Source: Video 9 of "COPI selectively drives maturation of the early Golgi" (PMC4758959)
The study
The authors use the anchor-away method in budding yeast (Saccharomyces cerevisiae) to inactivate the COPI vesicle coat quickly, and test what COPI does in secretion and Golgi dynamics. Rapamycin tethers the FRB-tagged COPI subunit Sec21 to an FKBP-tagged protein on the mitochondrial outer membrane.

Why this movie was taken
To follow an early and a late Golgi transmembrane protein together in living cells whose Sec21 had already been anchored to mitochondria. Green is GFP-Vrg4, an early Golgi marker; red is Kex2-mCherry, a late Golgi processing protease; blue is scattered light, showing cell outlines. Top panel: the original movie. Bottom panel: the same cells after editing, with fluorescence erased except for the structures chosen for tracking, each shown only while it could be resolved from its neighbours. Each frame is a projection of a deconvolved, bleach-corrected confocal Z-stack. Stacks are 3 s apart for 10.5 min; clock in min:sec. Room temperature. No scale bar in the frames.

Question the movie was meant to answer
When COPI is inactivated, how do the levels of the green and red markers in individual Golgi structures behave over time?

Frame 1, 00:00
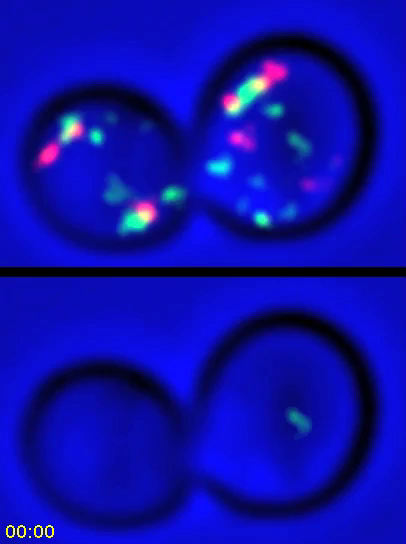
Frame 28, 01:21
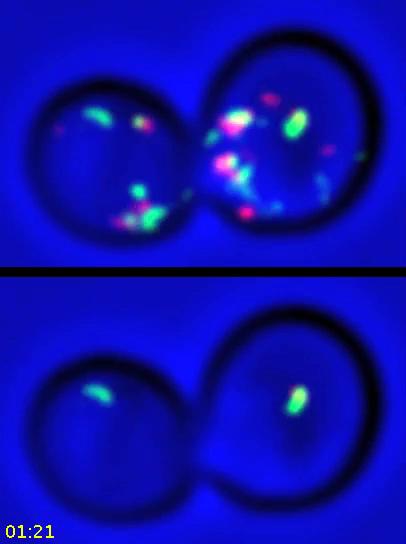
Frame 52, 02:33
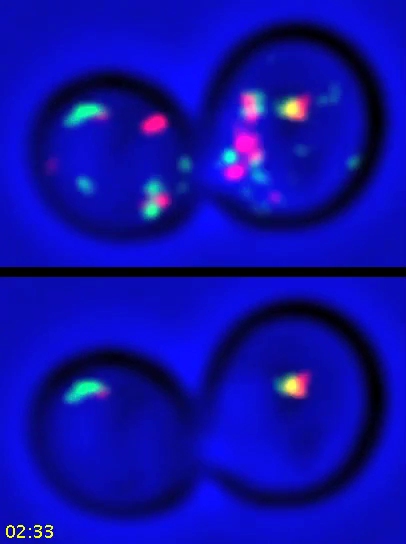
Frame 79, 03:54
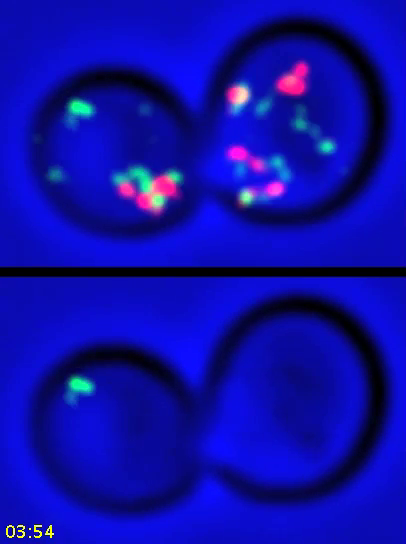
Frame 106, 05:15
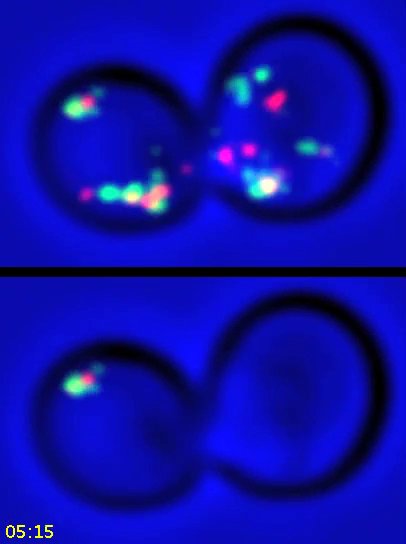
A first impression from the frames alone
Kex2 seems to alternate between two neighbouring bodies, as if one packet were handed back and forth. Frames: at 01:12 Kex2 is large on the tracked body and absent from the neighbour. By 01:21 it has left the tracked body and is appearing on the neighbour, which is Kex2-rich from 01:48 to 02:33. The neighbour vanishes at 02:33-02:36, just as Kex2 rises on the tracked body (strong at 02:42). Known: late Golgi proteins can recycle between cisternae. Inference: instead of independent vesicle filling, a sizeable Kex2 compartment may shuttle between partners by kiss-and-leave contact or wholesale transfer. That would explain why whole domains appear or disappear in a few seconds. The neighbour's Kex2 at 01:21 is weaker than what was lost, so the first handover is less secure than the second.

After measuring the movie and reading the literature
Kex2 alternates once; a handover is unsupported
In one pair of neighbouring Golgi bodies in one COPI-inactivated yeast cell, the late-Golgi enzyme Kex2 was high first in one body and then in the other, but the amounts do not match a packet handed across, so separate gain and loss by each body is the better reading, although a partial transfer at the second step cannot be excluded.

What cannot be tested comes first. Following Kex2 molecules between bodies needs 3D stacks or photoconversion, neither available. The evidence is one pair of bodies, in one cell, over one cycle.

What is seen: the tracked Vrg4 body loses nearly all its Kex2 between 1:12 and 1:21. The body on its neck-facing side becomes Kex2-rich, then loses all of it between 2:33 and 2:36. The first reader's order of events is right, but three details are not. The neighbour fills over about 40 s. The tracked body was already refilling while the neighbour was full, with equal amounts at 2:18 and 2:24. Its strong rise came at 2:45, not 2:42.

A handed-over packet predicts a steady sum. The pair's sum falls from 131 to 29, and from 55% to 20% of the cell's Kex2, before recovering. In simulated handovers with realistic noise the correlation test succeeded in 400 of 400 runs and the sum varied by 17%; here the correlation is not significant and the sum varies by 46%. The full back-and-forth reading is therefore not supported for this pair. A body in the other cell tracks this one at +0.42, showing how easily slow cycles line up.

The second step is less settled, and some measurements go against my reading. The tracked body's gain at the moment of loss occurs in only 7% of frames, and its gain over the next 20 s in 3%. Yet the lower cluster gains as unusually (2%), the two gains exceed the loss, and the neighbour had extended a lobe that way at 2:27-2:30. Partial transfer, movement and merging all remain possible; I put partial transfer at about 18%.

A simple alternative is that the neighbour is an ordinary maturing cisterna: it loses Vrg4 as Kex2 arrives and loses Kex2 after about 75 s (inferred). A green bridge with faint red in the gap at 1:30 leaves brief contact possible.

Other movies do not test the handover. The population comparison is negative but would miss one pair. Sudden loss of a Kex2 body also occurs with active COPI: 8 events in Video 8 against 1 in Video 9, three of them checked by eye.

The source paper plots this same tracked body in Fig 11C and reports Kex2 cycling. It also raises exchange by transient fusion and leaves it open. Only the timing of one unplotted neighbour is new, and its cause is untested.

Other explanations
1. One packet handed over and back: about 4%. Against: sum test, gap, gradual filling, coexistence. For: order of events.
2. Partial transfer to the tracked body at 2:33-2:45 only: about 18%. For: unusual gain (3-7% of frames). Against: the lower cluster gains as unusually (+92, 2%; its mid-right part +69, 3%), and the two gains together (148) exceed the about 77 lost, so other Kex2 must contribute.
3. The neighbour moved into the lower cluster: included within the best explanation; about 35% for the 2:36 event. For: second lobe toward lower right at 2:27-2:30, mid-right red 25 to 127 by 2:45. Against: immediate gain there is ordinary (+10, 36% of frames), and no path is resolved.
4. Artefact of stack motion, deconvolution or clipping: adds single-frame jumps such as 1:54; about 10% as the main cause; unlikely for the 75 s episode. 
5. Brief contact: a green bridge at 1:30, with faint red in the gap (29). It may be projection overlap, and at 1:30 the tracked body had already lost its Kex2. Not ruled out.

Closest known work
Nearest: PMC4758959 (source, opened): same body, same Kex2 cycling, exchange by transient fusion left open. Left as new: only the out-of-phase timing of one unplotted neighbour, in 1 pair. 
PMC5047698 (passages read): restates repeated loss and gain of late markers in these hybrids and reports slowed cisternal movement on COPI depletion; no handover in passages read. 
PMC6504898 (passages read): contact and separation as possible temporary continuity, continuous membrane with a neighbouring cisterna, and cargo reappearing in an earlier zone; follows cargo, not Kex2 in hybrids. 
PMC12458367 (passages read): Golgi-derived Kex2 vesicles captured at the bud neck; an AP-1/Ent5 route proposed. 
PMC3397496 and PMC8999060 (search abstracts only, not opened): kiss-and-run as a general model.

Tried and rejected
Full handover: rejected for this pair by a sum test that detects simulated cases. Anticorrelation: not beyond circular shifts. Red intermediate: none clear in kymograph, faint red only in the gap. Abrupt loss with nearby gain: Video 9 event gain 32, random median 23; Video 8 8 events, 6 of 8 with gain of at least 40 against 39% at random. That Video 8 excess fits moving or merging cisternae but could also be transfer, so it does not count against transfer as such. Population grid test: negative but weakly sensitive. Panel offset 276-277 px does not change tracked values. The automated distance in a check (122 px) is discarded, probably because the clock text entered the centroid; the kymograph gives about 55 px. Not possible: 3D stacks, photoconversion.

